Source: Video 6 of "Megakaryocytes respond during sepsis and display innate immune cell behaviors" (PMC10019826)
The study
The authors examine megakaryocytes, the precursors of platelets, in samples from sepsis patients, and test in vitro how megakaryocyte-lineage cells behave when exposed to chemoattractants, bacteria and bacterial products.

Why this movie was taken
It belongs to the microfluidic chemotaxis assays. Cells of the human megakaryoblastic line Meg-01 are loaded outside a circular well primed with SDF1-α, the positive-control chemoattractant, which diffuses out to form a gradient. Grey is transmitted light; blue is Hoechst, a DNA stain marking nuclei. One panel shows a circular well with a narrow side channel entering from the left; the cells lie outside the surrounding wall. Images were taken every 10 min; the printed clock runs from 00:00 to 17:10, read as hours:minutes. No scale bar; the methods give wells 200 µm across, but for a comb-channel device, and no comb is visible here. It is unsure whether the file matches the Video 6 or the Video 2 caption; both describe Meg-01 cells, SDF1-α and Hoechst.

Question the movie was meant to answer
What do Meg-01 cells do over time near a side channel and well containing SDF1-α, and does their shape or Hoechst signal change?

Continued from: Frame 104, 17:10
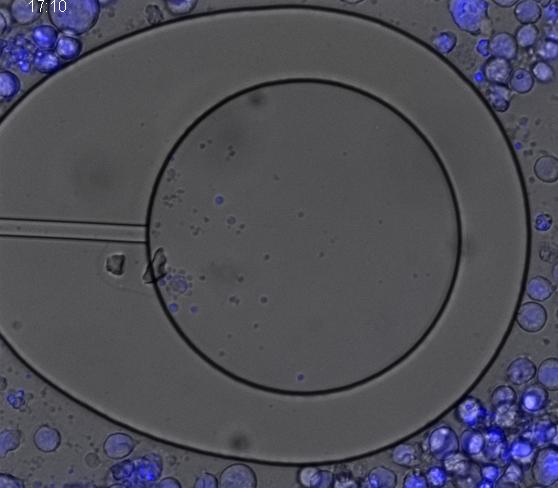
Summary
Meg-01 megakaryoblasts respond to SDF1-α through CXCR4 in other work (PMC11276893). Here the narrow side channel probably carries most of the cue. Outside the well, cells mostly stayed round and were rearranged by settling, weak flow and crowding, with only brief shape changes.

One cell polarised in the channel (01:20–01:40), its pale front ahead of its nucleus, and entered the well by 01:50, rounding up with an apparently intact nucleus. It then moved without a lasting heading, probably because SDF1-α was nearly uniform there, alternating between pointed, lobed and round shapes (02:00–04:40); part of this was probably drift. A Hoechst-free lobed mass appeared by 04:30. Its Hoechst began to divide at 05:00, by 05:20 it was a cluster of lobes, and by 07:30 it had separated into dozens of vesicles, most likely apoptotic bodies. These persisted to 17:10, first nearly still, then spreading slowly by diffusion and weak flow from about 12:00. Some cells outside also fragmented, while many stayed round and intact.

From 04:40 to 15:10 pale granular fronts entered the outer channel about ten times and withdrew within 10–30 minutes, none with a nucleus.

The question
The movie answers partly. It clearly shows what cells did: one nucleated Meg-01 cell crossed the visible channel into the well (01:20–01:50), changed shape repeatedly (02:00–04:40), then fragmented (05:00–07:30), its Hoechst passing from one compact nucleus to a few stained bodies among many unstained ones. Summed Hoechst in the well stayed similar through fragmentation and fell later about as much as in cells outside, so the DNA was divided rather than lost. The repeated pale fronts reached at most about half of the visible channel. In the authors' continuation recording of this well, a large cell's similar granular front fills the channel, its nucleus follows, and it stops part-way, which supports reading the earlier fronts as probing cells. These events fit the authors' Video 2 caption, which reports apoptosis and budding of platelet-like particles inside the well, not the Video 6 caption, in which the cell stops before entering. Outside cells mostly kept their shape, apart from transient deformation and some fragmentation; their Hoechst differences are confounded by cell exchange and focus. The movie does not establish that SDF1-α caused the entry: it shows one cell, no SDF1-α-free comparison and no view of the gradient. Steady flow is an unlikely carrier, because a particle in the channel barely moved for 40 minutes before and as the cell arrived, unless it was stuck.

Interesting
1. The cell that entered the well fragmented about 3.5 hours later. Nuclear squeezing, isolation or Hoechst phototoxicity could have triggered apoptosis, but outside cells fragmented too, so a link to migration is a guess. Apoptosis itself is fairly likely. Caspase-3 and annexin V reporters, caspase inhibition, lower light doses, and survival compared across channel widths would test this.

2. Most vesicles lacked clear Hoechst, while the largest body and a few others kept it until 17:10. The unstained ones could be DNA-free apoptotic bodies or platelet-like particles; I am unsure which. Annexin V alone cannot separate them, so CD41 and tubulin staining, mitochondrial potential and response to platelet agonists, with and without caspase inhibition, would help.

3. The largest stained body moved along the inner wall with its ring of small vesicles from about 12:00 and kept a close ring at 17:10, while other pieces dispersed. Membrane strands or sticky DNA may hold them, with moderate confidence. Membrane dye, high-resolution imaging and DNase treatment could distinguish these.

4. Fronts entered the channel repeatedly but only one nucleus passed, so nuclear size or stiffness may limit entry; this is a guess, because the channel's outer mouth is out of view. Actin and membrane labels with the whole channel in frame, wider channels and softer nuclei would test it.

